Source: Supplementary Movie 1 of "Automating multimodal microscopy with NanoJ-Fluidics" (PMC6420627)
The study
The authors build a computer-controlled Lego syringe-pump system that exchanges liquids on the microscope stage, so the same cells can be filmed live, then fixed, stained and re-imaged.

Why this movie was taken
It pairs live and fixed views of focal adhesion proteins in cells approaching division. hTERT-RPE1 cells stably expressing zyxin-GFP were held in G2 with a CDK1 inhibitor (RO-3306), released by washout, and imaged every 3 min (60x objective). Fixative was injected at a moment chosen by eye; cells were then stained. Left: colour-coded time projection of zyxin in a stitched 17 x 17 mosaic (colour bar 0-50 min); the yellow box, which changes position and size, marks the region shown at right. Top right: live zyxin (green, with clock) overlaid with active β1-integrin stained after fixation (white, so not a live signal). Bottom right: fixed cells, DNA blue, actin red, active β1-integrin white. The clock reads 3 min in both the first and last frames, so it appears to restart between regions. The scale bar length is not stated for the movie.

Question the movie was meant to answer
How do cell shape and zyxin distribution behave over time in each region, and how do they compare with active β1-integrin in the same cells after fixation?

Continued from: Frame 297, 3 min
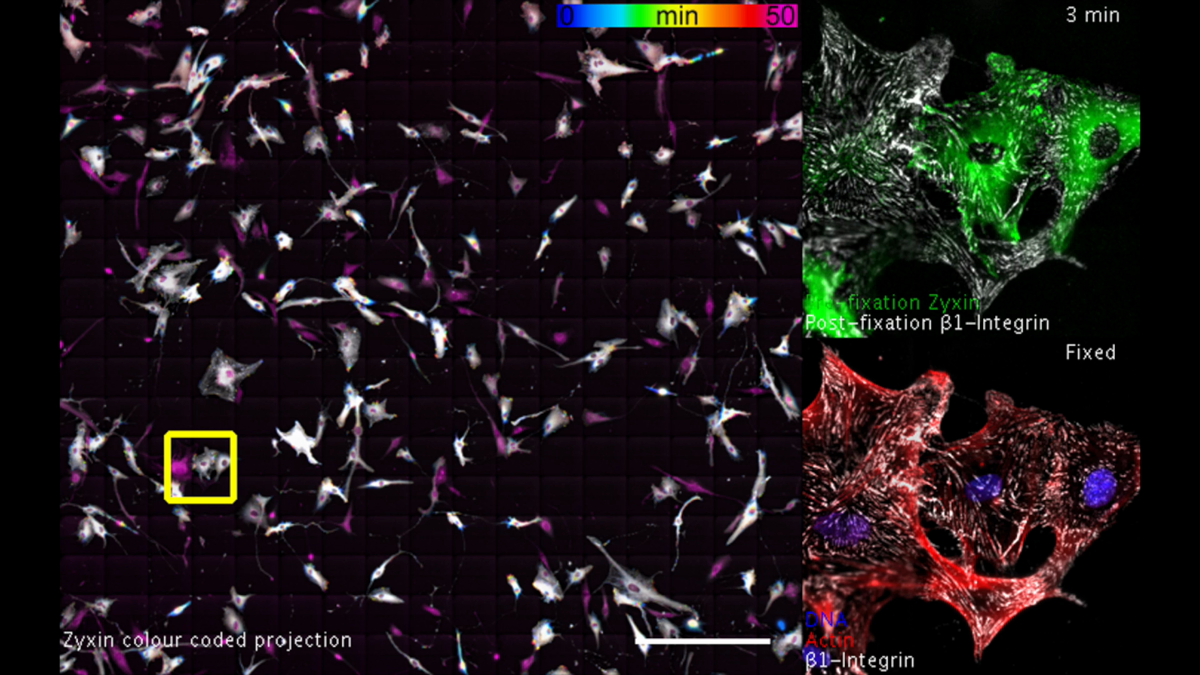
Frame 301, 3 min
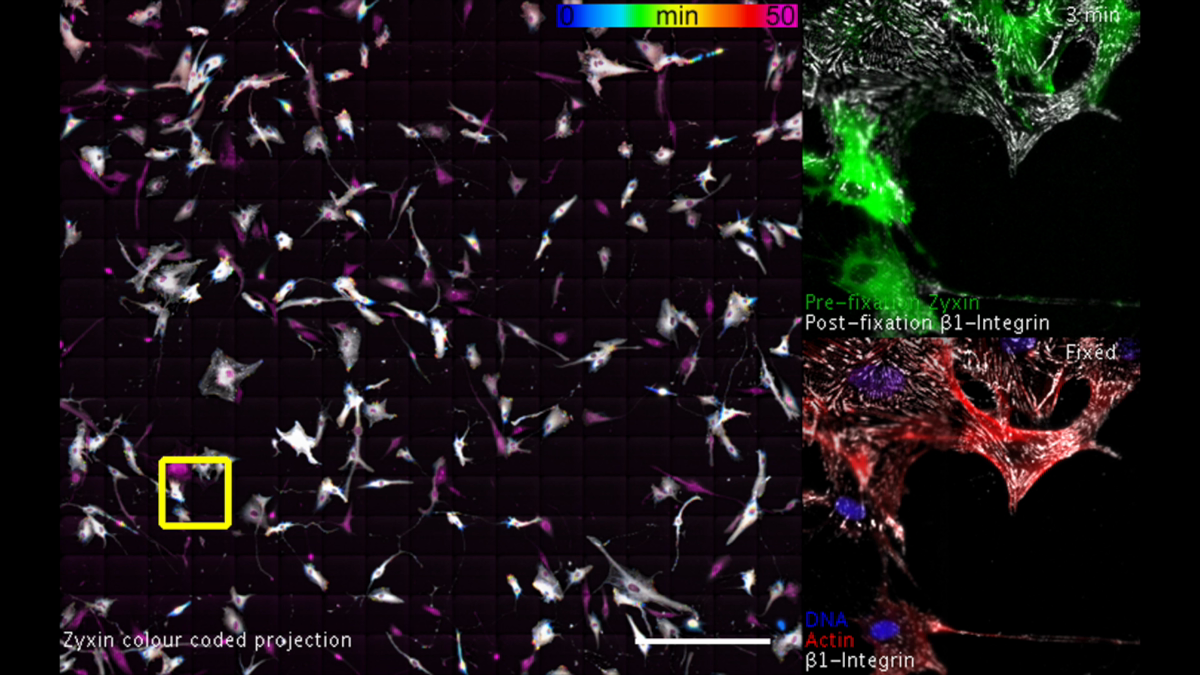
No biological time passes: the clock stays at 3 min while the view slides down to two more cells below the group, both spread on the matrix. Comparing their live nuclear shadows with the fixed nuclei suggests they later moved modestly apart. The zyxin-bright cell's nucleus ends up slightly closer to the group, while the dimmer cell's lies farther away, toward its long process. The dimmer cell also had fine zyxin-containing extensions on its opposite side, where fixed actin is largely missing, so it probably withdrew that side. This looks more like ordinary migration or remodelling than mitotic rounding, though the direct motion is not shown here.

Its long process holds faint zyxin live, and actin and active β1-integrin along nearly the same line after fixation. It was probably kept in place by integrin attachments while the body shifted. The bright cell's actin is weak despite its intense zyxin, so that brightness probably reflects high expression and cytoplasmic zyxin rather than unusually loaded adhesions.

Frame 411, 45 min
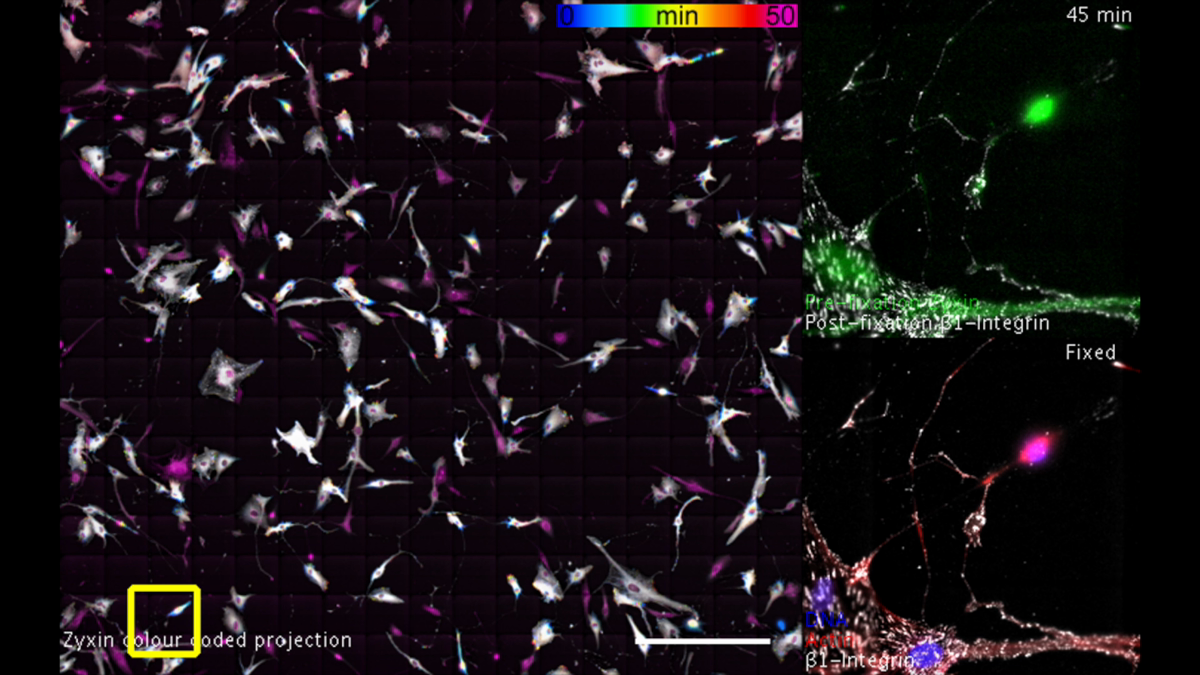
In a new region, a second zyxin-bright cell rounds up on its own clock, again while its neighbours stay spread. At 3 min it is a spindle with an oval nuclear shadow and opposed extensions. Between 12 and 18 min it loses nearly half its outline, and the shadow shrinks to a slit. The body is still tapered at 30 min, oval by 36 min and nearly spherical by 42 min. This fits mitotic entry, although the fixed body's overlapping actin and DNA resolve no chromosomes, so envelope breakdown is unproven and death remains possible.

The withdrawn end is informative: dots of active β1-integrin lie where that end carried zyxin streaks at 12-15 min, with almost no zyxin or actin left. That supports integrin outlasting zyxin better than the first rounding did, though the dots may be membrane left behind rather than a working tether. On the other side, thin processes and a β1-rich knob persist, probably still anchoring the cell.

Between 42 and 45 min the sphere dims and looks smaller as a β1-rich neighbour brightens in place and background rises, again suggesting fixation, with some rescaling, and not zyxin redistribution.

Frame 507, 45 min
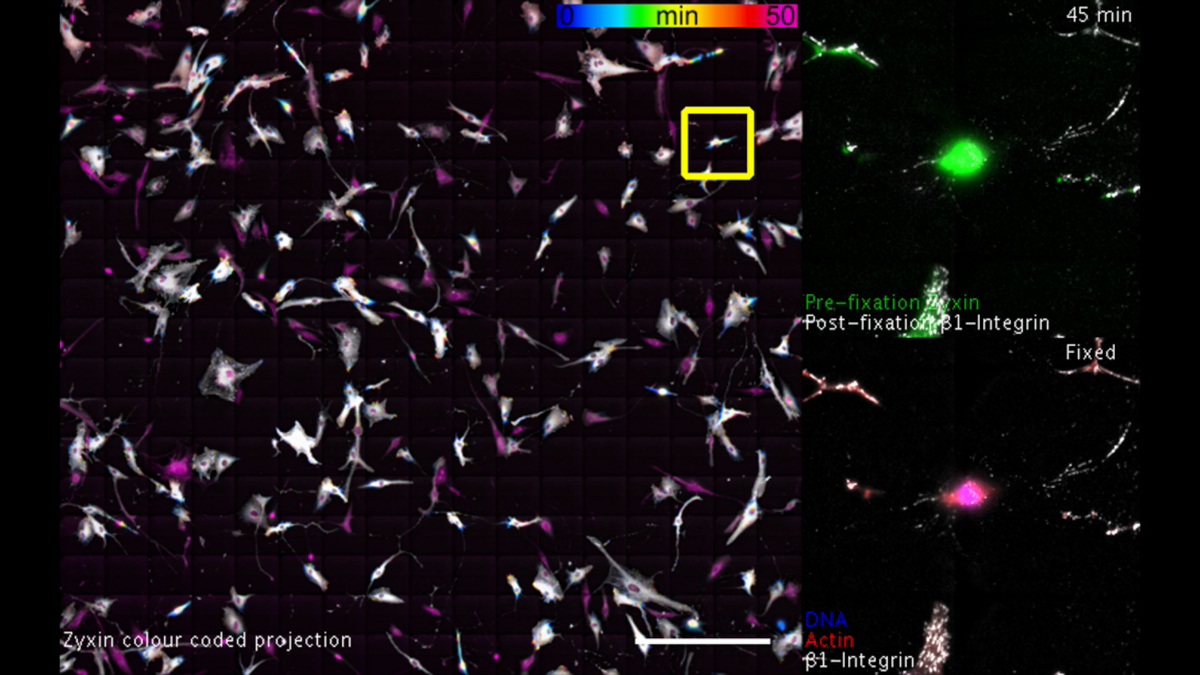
A third zyxin-bright cell rounds up in a new region, again withdrawing its adhesive extensions before it becomes a sphere. At 12 min it is spread, with a dark nuclear shadow, short lobes on one side and a long arm. Zyxin spots and streaks mark the lobe edges and arm tip, so its adhesions were still loaded just before it let go. Between 15 and 18 min it loses about a third of its outline as most of the lobes withdraw. By 24-27 min the shadow has filled in and the arm is thinner and shorter. By 39-45 min the arm is absorbed into a nearly spherical body. Three similar roundings fit release from the G2 block, with cortical contraction overcoming weakened adhesions, though the compact fixed DNA still resolves no chromosomes.

This is the clearest separation of the markers so far. Active β1-integrin, stained after rounding, lines the arm's outer footprint, where zyxin streaks lay at 12 min, and fine fibres beneath the former lobes, where zyxin has withdrawn. The lobe-side fibres reach the body, so they may tether it. The arm-side trail is separated from it by a gap and also extends beyond the arm's 12 min tip, so part may be older membrane left on the matrix.

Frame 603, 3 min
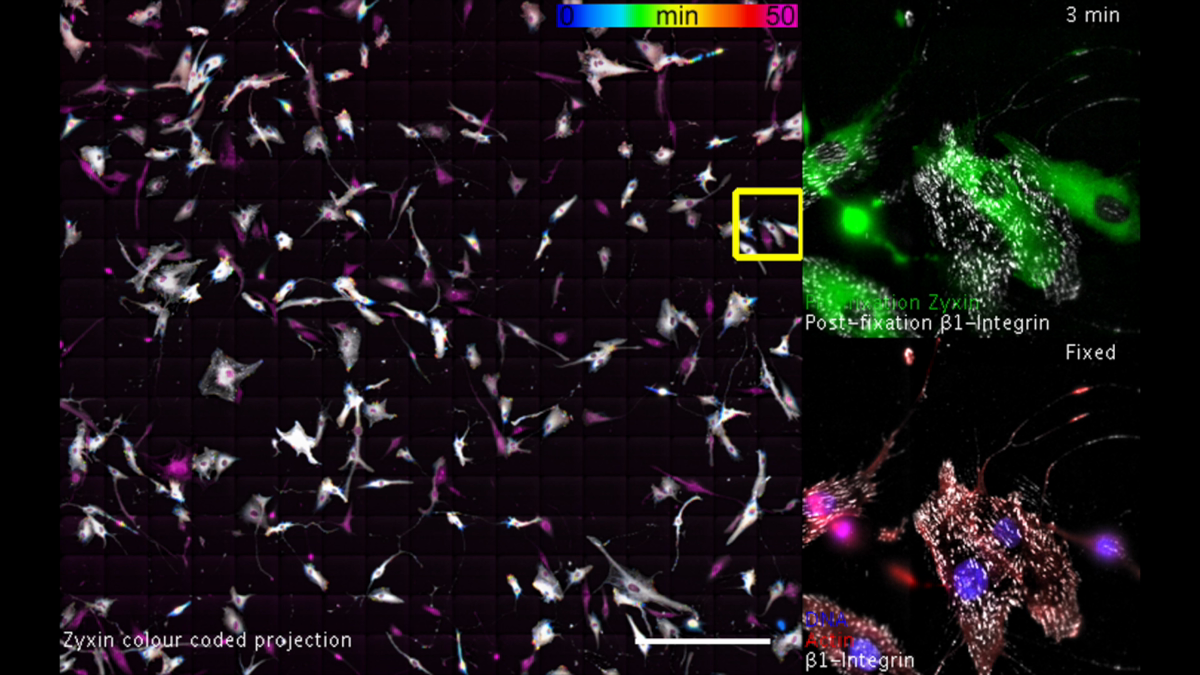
The last cell gains one more time point: at 48 min its sphere dims and looks smaller, probably fixation rather than further contraction. Its footage then replays the rounding, so it did not respread, and the view slides to a crowded group at 3 min.

These neighbours differ sharply in attachment. The rightmost zyxin-bright cell is broadly spread around a clear nuclear shadow. Its fixed nucleus lies almost in the same place, but surrounded only by a small body and thin actin processes, so it probably contracted later, perhaps in another mitotic rounding. After fixation most of its former footprint holds few active β1-integrin patches, but short parallel β1 lines with little actin lie under its pointed end, so integrin may have outlasted the retreat there.

A compact, zyxin-bright cell with a tail has already drawn in. Its likely fixed nucleus lies closer to the upper-left neighbour, suggesting displacement. Early mitosis, migration and death all remain possible.

The central mass has two fixed nuclei. One lies in a zone dense with β1 patches but poor in zyxin, beside a zyxin-rich partner. This probably reflects another low expressor, since that strip registers late in the projection, rather than zyxin loss.

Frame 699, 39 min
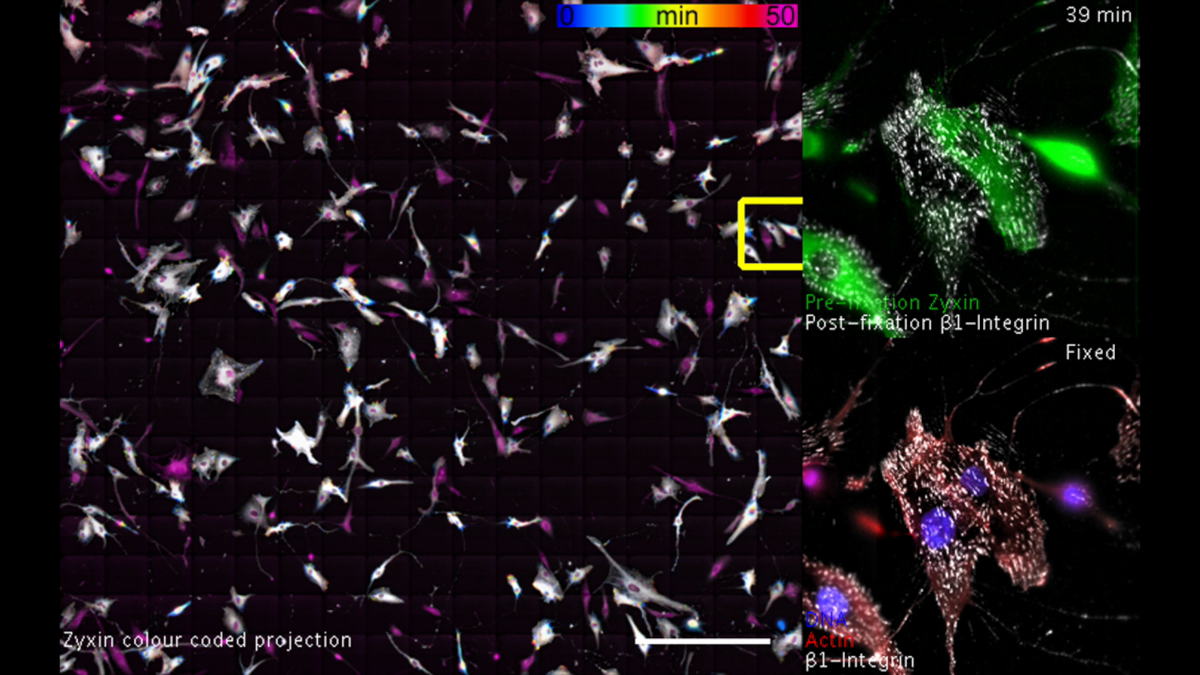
The broadly spread, zyxin-bright cell on the right contracts, as I suspected: a fourth probable mitotic rounding, seen twice because the footage replays. At 6-9 min it is wide. By 21-24 min it has narrowed into a tapered body with its nuclear shadow still outlined, so withdrawal starts before any clear sign of envelope breakdown. The shadow fills gradually and is gone by 36 min. By 39 min the cell is a bright spindle, and at 42 min an oval. Its pointed end carries parallel zyxin streaks at 18 min. Once it has withdrawn, active β1 lines lie on the same tracks with almost no zyxin or actin, so integrin outlasts zyxin at these adhesions, though little β1 marks the sides it vacated. Fixed actin processes still join its ends, probably as tethers.

The compact cell shifts away from the group by 18 min, toward its upper-left neighbour and partly out of view, leaving its tail segment behind. Fixed actin without DNA lies there, probably a severed cytoplasmic piece. This favours tail detachment during migration or contraction, though early mitosis remains possible.

The central pair stays spread. Zyxin advances into the lower β1-rich margin by 39 min, with aligned streaks, so that mismatch was timing. Zyxin stays scarce in the neighbouring strip until it brightens in place at 48 min, just after the neighbours dim at 45 min. That is probably fixation again, and supports low expression.

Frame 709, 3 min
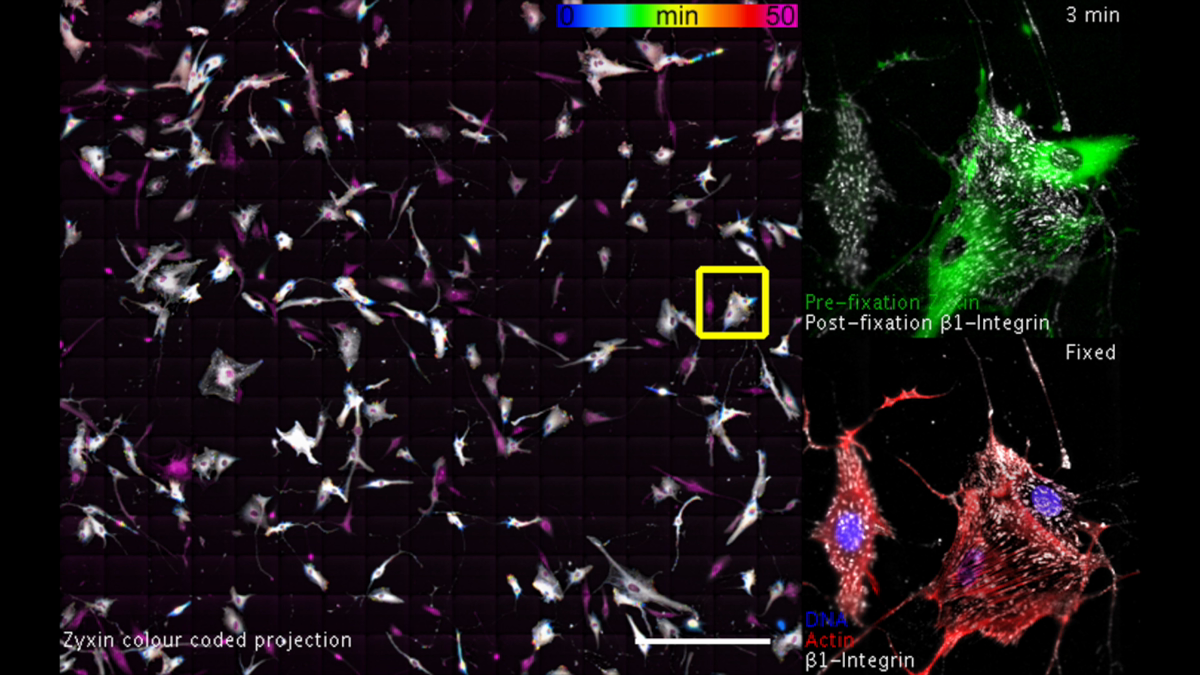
The right-hand cell finishes contracting: its shadowless spindle of 39 min is an oval by 42 min and a small, slightly elongated body at 45 min, matching its compact fixed DNA. That strengthens the case for mitotic rounding, though chromosomes remain unresolved. The stationary neighbours dim together at 45 min, again more likely fixation than adhesion loss, so part of the cell's last apparent shrinkage may not be contraction.

The view then moves to a new group at 3 min. Two adjoining cells have nuclear shadows that nearly match their fixed nuclei, so both bodies stayed put. The upper, zyxin-bright cell has a pointed arm that lacks clear actin after fixation and registers early in the projection, so it probably withdrew later. Its lower partner holds aligned zyxin streaks where stress fibres and active β1 patches later run in parallel, fitting adhesions under tension.

The nearby spindle cell has dense β1 but almost no zyxin and registers late, probably another low expressor. Yet a process beyond its tip carries zyxin, and actin marks the same place after fixation. It may be another cell's remnant.

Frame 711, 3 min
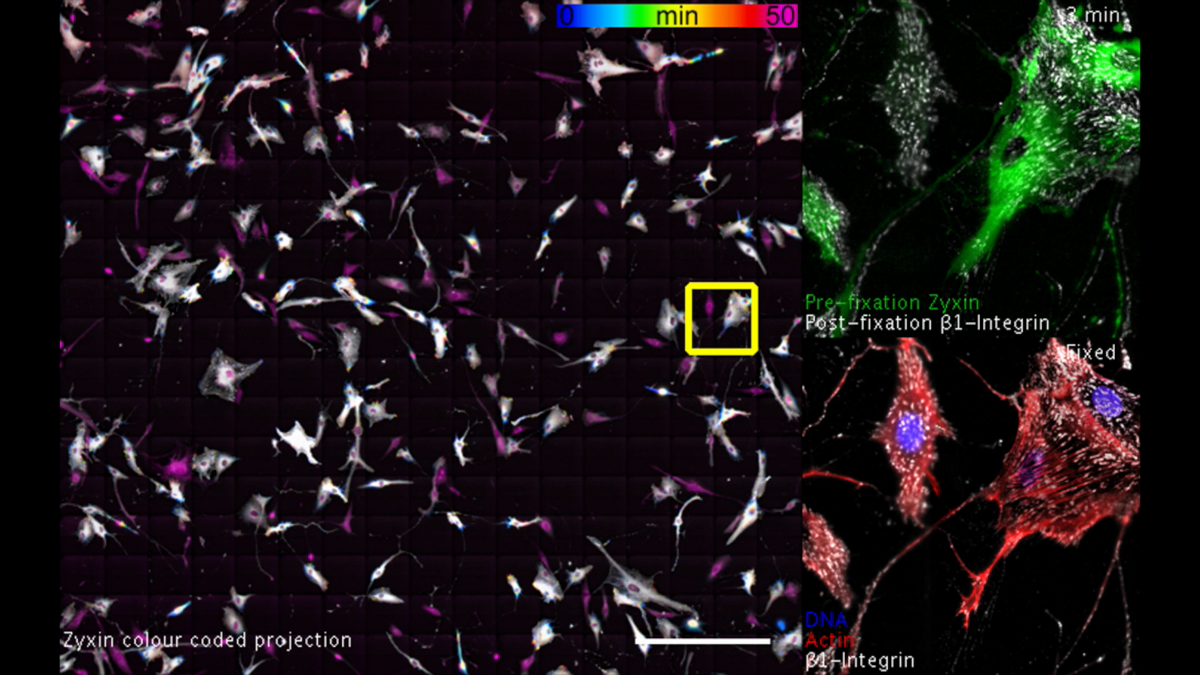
No biological time passes: the clock stays at 3 min while the view slides down the same group. The lower partner's body stays put, with its nuclear shadow nearly matching the fixed nucleus, but its edges seem to remodel before fixation. At 3 min it has a broad, zyxin-filled arm. After fixation only thin, actin-rich processes follow that path to nearly the same end, so the arm probably drained of cytoplasm while its tip stayed anchored. Beside it, actin and active β1-integrin fill a rounded margin poor in zyxin at 3 min, probably a later protrusion. Together these suggest a spread cell shifting its edges, not mitotic rounding.

A long, thin process runs along this cell's edge and out of view, so it may belong to this cell or to another. It carries faint zyxin slightly to one side of the later β1 and actin line. Since the neighbouring nucleus is nearly in place, the process probably swung sideways before fixation, so this offset is weak evidence of marker separation.

The spindle cell's β1 patches cover its whole footprint, still with almost no zyxin, consistent with low expression.

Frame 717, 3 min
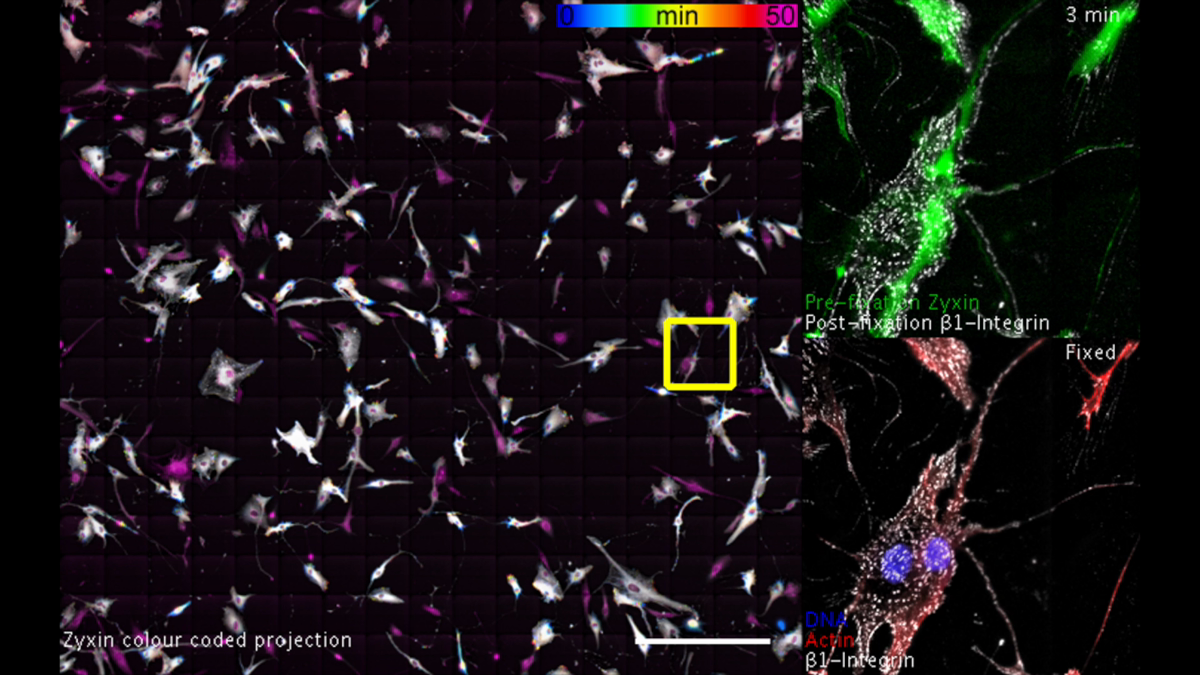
No biological time passes: the clock stays at 3 min while the view slides down to a closely apposed pair. Zyxin fills a narrow, bright cell lying along a broader neighbour, whose footprint is dense with active β1-integrin but nearly empty of zyxin. Each has a fixed nucleus, and the broad cell registers late in the projection, so it is probably another low expressor. Such unequal zyxin-GFP argues against a binucleate cell or recent sisters, which would share cytoplasm. The narrow cell's fixed nucleus lies where zyxin is brightest, with no live shadow, perhaps because the body is thick; mitosis cannot be inferred.

The long process from the previous view widens into this narrow cell, so it is probably this cell's tail, running past the lower partner. Its side branches hold β1 and actin with faint zyxin, probably attached extensions.

Fine β1 lines continue beyond the lower partner's arm, in live zyxin and fixed actin alike, suggesting older retraction fibres or membrane left behind.

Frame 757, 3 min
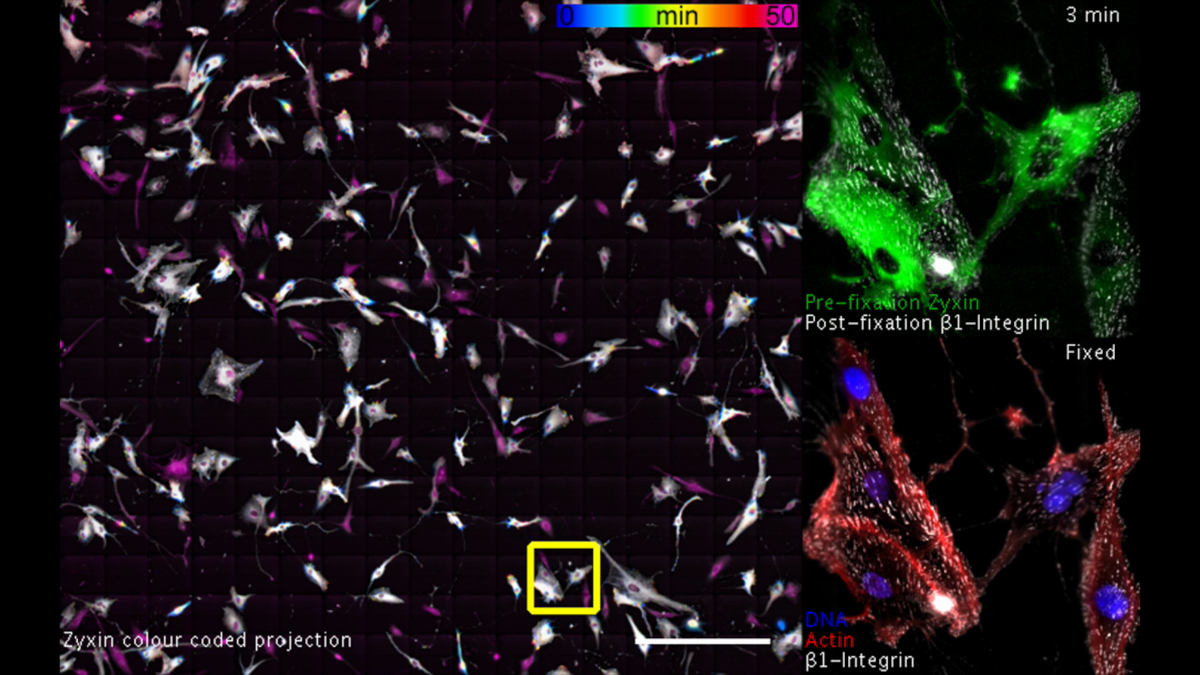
No new biological time passes: the clock reads 3 min as the view slides through sparse areas and returns to the first group, so these are cells whose fate has already been shown. On the way, a zyxin-bright spindle cell appears in the same place as a fixed, compact body with dense DNA and thin actin tails. It probably rounded later, a possible fifth case, though its contraction was not filmed here.

Back in the first group, all the cells stayed spread through 42 min, which makes them a useful contrast to the rounding cells: release from the block did not bring every cell into mitosis in this time. The two zyxin-rich cells have nuclear shadows slightly offset from their fixed nuclei, the small shift already seen. The third nucleus lies in the upper extension, where zyxin is weak now but brightened in place at 45 min, so that strip is probably a low expressor rather than a later protrusion.

The star-shaped cell is seen here before it drew in part of its free side; after fixation its long tail remains as a thin actin process, so it lost some spread area while staying attached. The small DNA-free body above it has fine actin threads to processes on both sides and stays put. The saturated β1 spot, also without visible DNA, is probably an antibody aggregate.

